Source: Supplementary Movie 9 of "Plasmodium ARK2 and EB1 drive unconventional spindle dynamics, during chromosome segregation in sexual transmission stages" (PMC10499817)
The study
The authors examine where ARK2 and EB1 are located in the rodent parasite Plasmodium berghei, and what happens in the mosquito stages when ark2 expression is knocked down or eb1 is deleted.

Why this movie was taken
It is the control for a motility assay comparing ookinetes with lowered ark2 expression (Supplementary Movie 8) with control parasites (WT-GFP, wild-type parasites expressing GFP; this movie). Ookinetes, described in the paper as elongated and banana-shaped when mature, came from 24 h cultures, were mixed with an equal volume of Matrigel and sealed under a coverslip; the gel set at 20 °C for 30 min. Single grey panel, differential interference contrast, 63x objective; no fluorescence is shown. Methods give one frame every 5 s for 100 cycles; the file has more distinct frames than that, so its real timing is unsure. No clock, scale bar or labels are printed; other objects in the field are not identified.

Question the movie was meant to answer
What do control ookinetes do in the gel over time, in position, orientation and shape?

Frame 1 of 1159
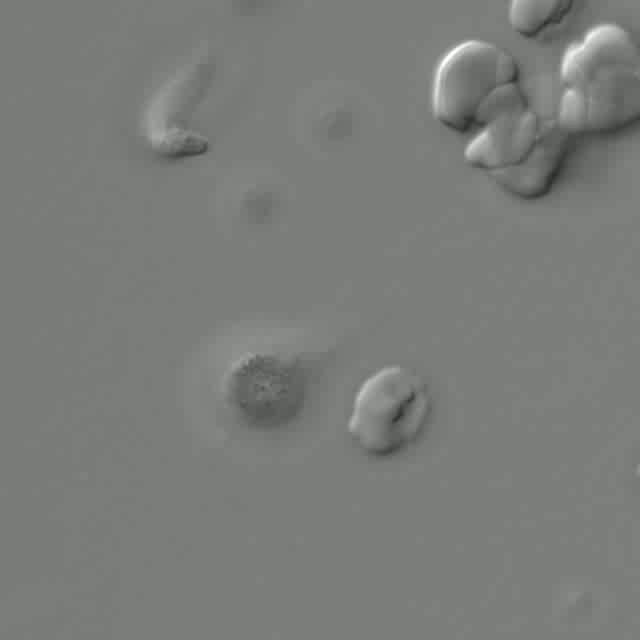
The system is the Plasmodium ookinete, the motile stage that a fertilised zygote becomes in the mosquito midgut, where it must cross the gut wall before it can form an oocyst. From other work, it glides without cilia or crawling protrusions: adhesins such as CTRP, secreted at the apical end, bind the surroundings, and a myosin A motor anchored in the inner membrane complex drives actin and the attached adhesins rearward, pushing the cell forward. Microtubules running back from the apical end under the pellicle help hold the curved shape, so gliding in a 3D gel often follows a corkscrew path. Matrigel supplies something to grip, and this control shows what parasites with normal ARK2 can do.

One elongated, bent cell near the upper left has the form of a mature ookinete. Its short arm is sharp and granular while the longer arm fades out of focus, so it lies obliquely through the gel, and the angle between them may be partly flexion and partly tilt. Which end is apical cannot be told yet. The round granular cell lower down could be an unconverted zygote or female gamete, and the smooth clustered bodies are probably blood cells; both are guesses. A single frame cannot show whether anything is gliding.

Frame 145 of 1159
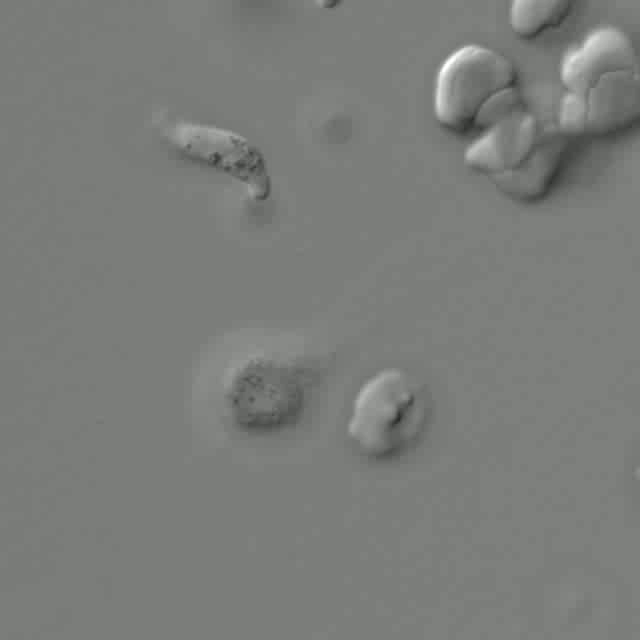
The ookinete is gliding, and the short arm noted earlier is its leading, so presumably apical, end. That tip advances steadily toward the lower right while the blood-cell cluster shifts only slightly, so drift cannot explain the movement. The rear is drawn along behind: the out-of-focus arm shortens, and the trailing end now lies near where the bend was. The body has therefore threaded around a turn that stayed roughly fixed in the gel, as expected if adhesins grip the Matrigel while the actomyosin motor drives them rearward. Part of the first bend was thus probably path curvature.

Late in the interval the front turns sharply downward, forming a new bend behind a narrow, granule-free tip. The pellicle flexes to allow this, and a helical path seen from one side could add to the curve. More of the cell now lies in focus, exposing dark granules, probably haemozoin inherited from the female gamete. The round cell stays in place.

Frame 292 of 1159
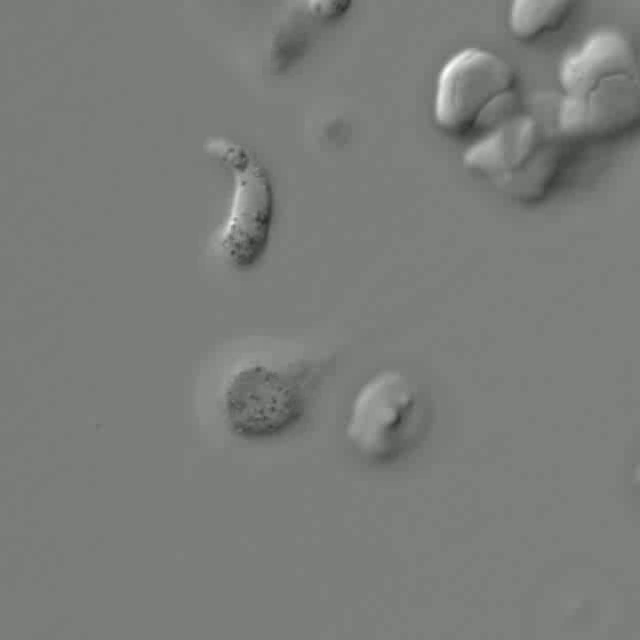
The ookinete keeps gliding and completes its turn by threading its body through it. The front pushes downward, then curves slightly back toward the left, while the rear follows through nearly the same place in the gel. Granules crowded behind the narrow tip move forward into it and the tip fills out, with a slight pinch on the inner side of the bend while they pass. The bend travels backward along the cell and now lies near the tail, which fits continued rearward adhesin transport against a fixed grip.

The front's visible advance slows late in the interval, yet the rear keeps coming. The tip is now a blunt, granular end with a soft halo, so the apex is probably leaving the focal plane rather than stalling. Same-sided turning combined with this depth change would suit a corkscrew path, though less than a full turn is visible. Granules now sit mainly toward both ends, with a clear middle; the tail group could partly reflect a changed optical section.

The round cell stays put. At the upper edge a sharp cell end enters first, then a blurred, elongated front advances from beside it, possibly a second ookinete already leaving the focal plane.

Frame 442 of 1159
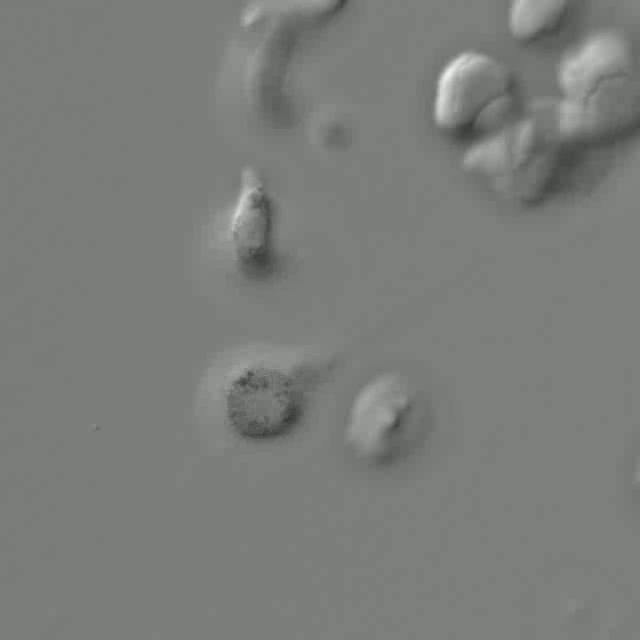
The ookinete is now gliding largely along the viewing axis. Its front hardly advances across the field, while the tail keeps coming down behind it, so the visible body shortens and looks straighter. The front blurs into a soft shadow while the rear half of the same cell stays crisp, so the body must be tilted, which supports the earlier reading that the apex is leaving the focal plane rather than stalling. The blood cells lose about a quarter of their fine detail, so a slow focus shift adds to the blur. Real shortening is unlikely, because the pellicle and its microtubules should hold cell length. A turn into depth after a turn in the plane strengthens the case for a corkscrew path, though its direction in depth cannot be read.

The body at the upper edge is probably a second gliding ookinete: its blurred front extends steadily inward, first angling left, then bending back right as more of the elongated cell enters. Late in the interval a small bright tip appears beside its rear, either a fold of the same cell or the front of another.

The round cell stays in place; its granules now look concentrated near the rim, through either internal movement or a slight focus change.

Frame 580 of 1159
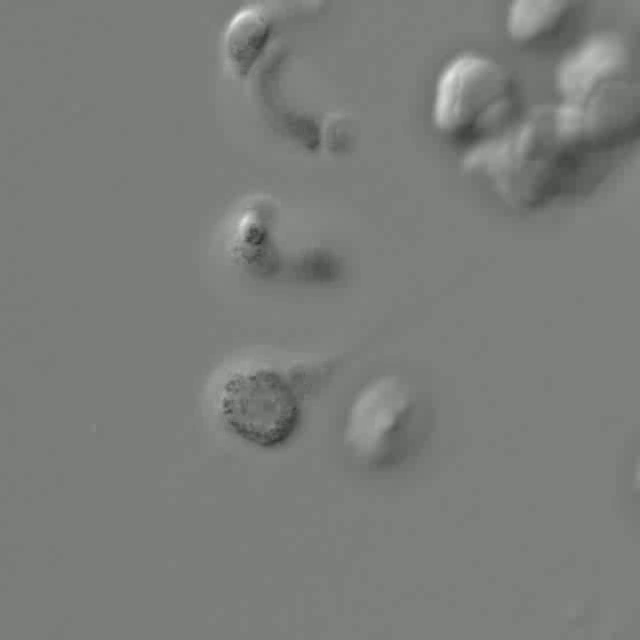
The first ookinete glides on at another depth, and its front has now turned right. A blurred front emerges from beneath the visible rear, faintly at first and then lengthening more quickly, while the rear keeps sinking toward the bend. The apex was therefore advancing out of focus, and the earlier shortening was tilt. This turn runs opposite to the previous one in projection, so same-sided turning no longer describes the path. A corkscrew seen from the side would alternate this way, though a change of direction could too. The rear granules bunch into a compact cluster, probably because that end is now seen nearly end-on.

The second ookinete's front curves down and right and meets a small round body, sharpening as it nears focus. The body barely moves, so contact or overlap in depth remains open. The bright tip behind it swells into a rounded, granular profile that advances downward. The second cell's blurred rear now tapers to its own end alongside, so this profile is probably the front of a third ookinete.

The round cell stays in place while its granules rearrange. Internal movement or slow rotation is possible, but its sharper outline shows that refocusing contributes.

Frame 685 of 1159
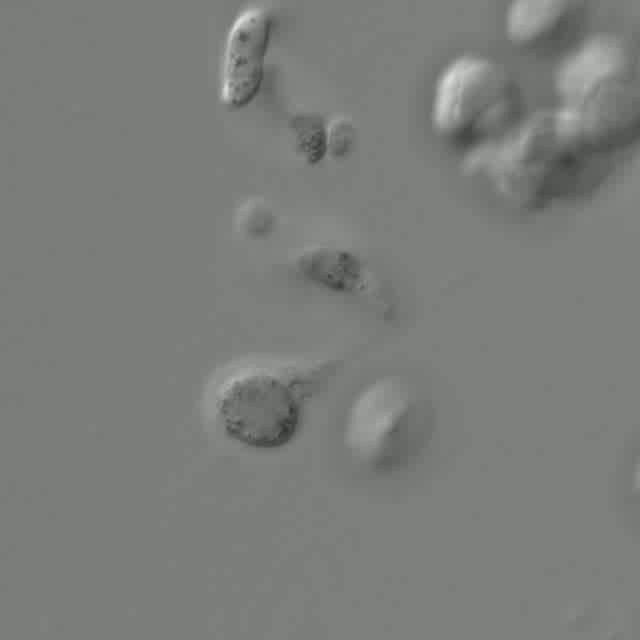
The first ookinete is gliding obliquely through the gel and seems to be passing through a constriction. Its front comes into focus early, then a narrow, almost granule-free tip pushes on ahead, curving downward and fading, while the granule-filled body crowds up behind a neck that hardly moves in the gel. In Toxoplasma, a related glider, such fixed rings are places where the parasite grips the matrix and pulls it inward, and stationary constrictions have also been reported in ookinetes crossing the mosquito midgut (PMC9839348). Tilt contributes too: mid-body is sharp with both ends soft, so some of the tip's thinness may be lost focus.

The third ookinete shows the same thing in better focus. A slender clear tip emerges from its rounded shoulder, granules follow into it, and the waist between them stays in place until the front has filled out and the cell is evenly wide again. Its free front points away from the second cell's curved body, which confirms that it is separate.

The second ookinete's front barely advances beside its round neighbour but sharpens and shows granules, suggesting movement along the viewing axis, perhaps deflected by contact. A small round body stays where the first cell's rear was. The large round cell still does not glide.

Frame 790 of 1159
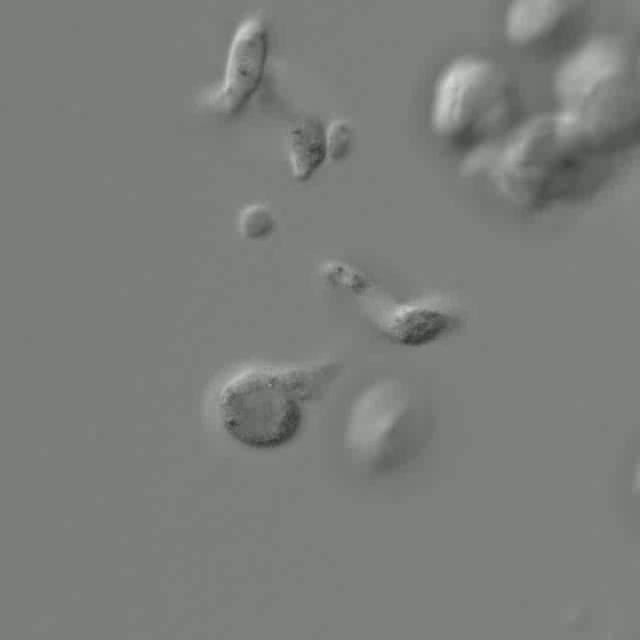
The first ookinete draws its contents through the narrow part and goes round another turn. Granules held up behind the neck pass into the thin tip, which sharpens and swells into a granular end, then swings right and runs on as a soft narrow front. The pale narrow stretch moves back along the cell as the rear follows and tapers into a thin granular tail. Front and tail are now both near focus with a blurred body between them, so the cell arches through depth. That is better evidence for a corkscrew path than bends in the plane alone, though a slight focus shift may contribute, since the small round body also sharpens.

The second ookinete pushes a clear, narrow tip downward past its neighbour, so contact has not stopped it. The third, late in the interval, bends its front sharply left and draws its rear down, confirming that it glides.

The round cell stays put but shows a tapering granular projection on one side. The projection was there as a blur from the start and has only come into focus. It may be a retort, a zygote partway to an ookinete, though an overlapping cell is possible.

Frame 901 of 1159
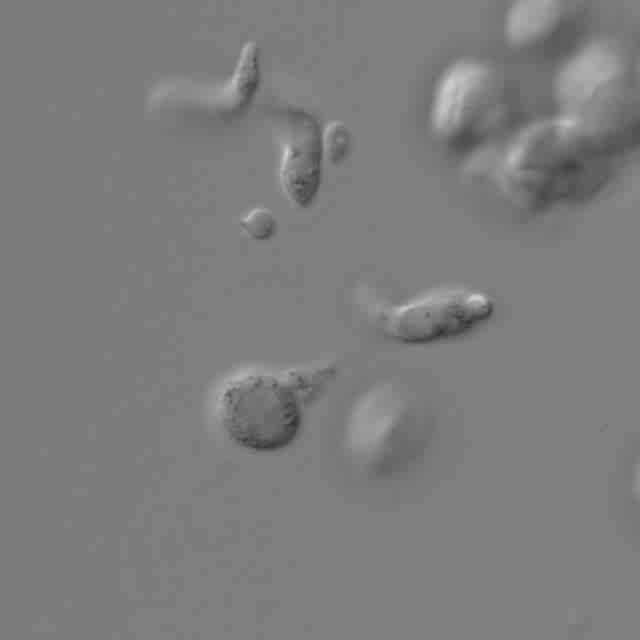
All three ookinetes are still gliding, and the third shows most plainly how a body follows its front. Its blurred front lengthens leftward while its rear is drawn down toward a bend that hardly moves in the gel, again what a fixed grip with adhesins driven rearward should produce. The rear narrows to a point as it comes in, probably the tapered posterior end reaching the focal plane.

The first ookinete's front advances rightward and slightly upward, quickly at first, then slows in projection as its end sharpens into a bright, clear knob with granules gathering behind it, perhaps the start of another constriction. Its tail meanwhile fades, so the cell is again changing depth as it goes, consistent with a corkscrew but not proof of one.

The second keeps pushing its tip down, bending its body around the small neighbour, which stays put and so may act as an obstacle.

The round cell does not glide, and its projection has not grown, so the retort idea gains no support as active conversion. The little round body puts out a short thin projection that is longest around frames 870–890 and already shorter now. Its outline stays sharp meanwhile, so the process itself moves, or the body turns.

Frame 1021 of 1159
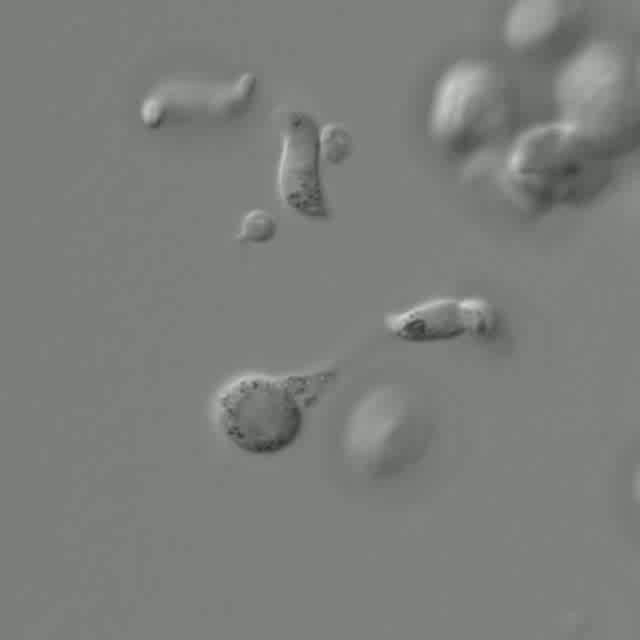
The first ookinete is squeezing forward through another constriction. The bright knob at its front rounds up and fills with granules while the body behind shortens and its faint tail is drawn in. The neck between them, about a sixth narrower than the parts on either side, hardly moves in the gel, so it passes backward along the cell. This repeats what the first and third ookinetes did earlier. In Toxoplasma, the regular formation of such necks and the inward pull on the matrix argue for a grip ring rather than a gel pore (PMC9839348), but this movie cannot tell the two apart. Late in the interval a blurred front turns downward beyond the knob, so the cell also bends into depth. Some granules pass forward, while a dense cluster appears at the rear, through crowding or refocusing.

The second ookinete draws its rear in past its nearly fixed neighbour and straightens, while its tip advances slowly and angles right. The third keeps pulling its rear down to its bend as its front sharpens and starts to turn downward.

The round cell's projection still does not grow. The little round body loses its projection, then shows a point facing another way.

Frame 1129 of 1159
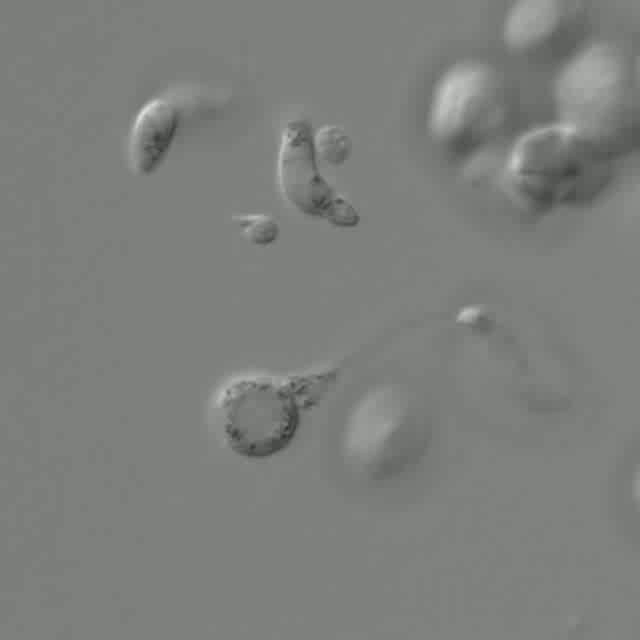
The ookinetes keep gliding, and the second one now forms a constriction too, so all three have done so. It pushes out a narrow tip that fills into a rounded knob, leaving a waist with granules gathered at it. Front and waist are both in focus, so tilt alone is unlikely: the pellicle seems to yield locally as the motor drives the cell through a grip ring or a tight point in the gel.

The first ookinete has almost finished passing its own neck, which stays put. Its dense granules travel forward to it and vanish, leaving only the bright tail end, while a blurred front curves away downward at another depth and then turns right. A faint line joins the region of its tail to the round cell's projection. Line and projection were both there before this ookinete came near, so its passage did not make them; the line may be an older tunnel in the gel, or shed surface material. The projection is still not growing.

The third ookinete swings downward; its granular front fills out as its rear fades and follows. The little round body's point withdraws and a longer thin projection appears facing another way, through rotation or its own activity.

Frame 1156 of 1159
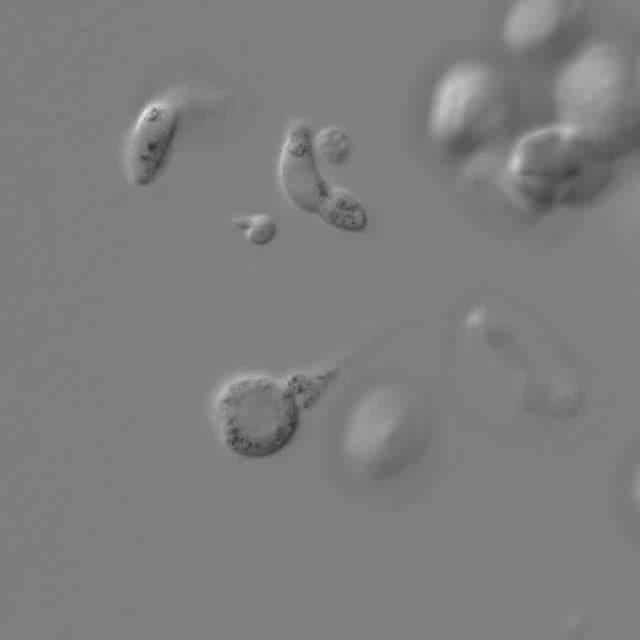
All three ookinetes are still gliding as the movie ends, and the second shows its contents passing through the constriction. Dark granules crowded behind its waist move through it and fill the front, which widens and advances, while the waist hardly shifts in the gel and the rear is drawn in only slightly. Probably the motor pulls the pellicle forward past a fixed grip or tight gel pore, and cytoplasm is squeezed through as the cell follows.

The first ookinete's bright tail shrinks into its own fixed neck, while its blurred front, already turned right, begins to hook upward, so it is changing course again. The faint line near it fades toward the tail; defocus could explain this, and nothing shows that the line was ever attached. The third extends its front downward, bringing a second granule group into view.

The round cell does not glide. These control parasites thus combine sustained gliding, repeated turns through depth and local, temporary constrictions; one field cannot give a typical speed or show ARK2's role.

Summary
Plasmodium ookinetes glide to leave the mosquito gut. From other work, apically secreted adhesins grip the surroundings while myosin A, anchored beneath the pellicle, drives actin and adhesins rearward. Frame numbers are the only usable times. The first ookinete, bent and oblique at frame 1, turns sharply at about 145, glides partly along the viewing axis by 442 and has turned again by 580. A second ookinete enters by about 240, meets a small round neighbour by 580 and works past it by 1021. A third shows its tip by about 442, advances downward to about 640 and bends left before 790. Each passes through fixed necks: the first at about 645–745 and again from about 900, the third at about 590–650, the second from about 1110. At 1156 the first lies on a new course at another depth, while the third has turned downward. The large round cell never glides.

The blood cells blur steadily, mostly before about 685, while the round cell sharpens, so a slow focus shift contributes to apparent depth changes. The faint line and the projection beside the round cell are visible near the start, before the first ookinete approached, so that ookinete did not make them.

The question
The control ookinetes glide persistently, change direction repeatedly and keep an elongated form while bending and narrowing locally. The first ends roughly three body lengths from its start, against a shared drift of at most about one-seventh of a body length. Frames 145–292 show its body following a nearly fixed bend; 580–901 show further turns and tilt. Temporary waists recur, and the third ookinete swings from a sideways to a downward course.

The movie answers the question clearly for movement and turning, but only partly for shape and 3D path. Tilt hides true length, a corkscrew is plausible but unproven, and uncertain timing prevents absolute speed measurement. Three cells cannot show ARK2's role; an ookinete in the ark2-knockdown movie also glides across its field.

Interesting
1. All three ookinetes pass through necks that stay nearly fixed in the gel, with a clear tip emerging first and granules following (645–745, 590–650, 900–1156). Toxoplasma does this in gel at rings where it pulls on the matrix, and similar stationary constrictions are reported for ookinetes in the midgut (PMC9839348). I am fairly confident of the constrictions; a grip ring is likely, but a tight pore is not excluded. Labelling CTRP and actin, tracking beads in the gel and varying gel density would separate these.

2. The round cell's granular projection points along a faint line visible from near the start to 1156. It could be a stalled retort with a shed trail, or lie beside an older gel tunnel. My confidence is low. Live staining for a surface protein such as P28, with optical sectioning, would test this.

3. The little round body puts out a thin projection at about 870–900, loses it by 911, shows a point facing another way by 1021 and a longer one by 1101–1156. It may be a motile or dying cell, or be rotating; my confidence is low. A DNA stain, a viability dye and 3D imaging would help identify it.

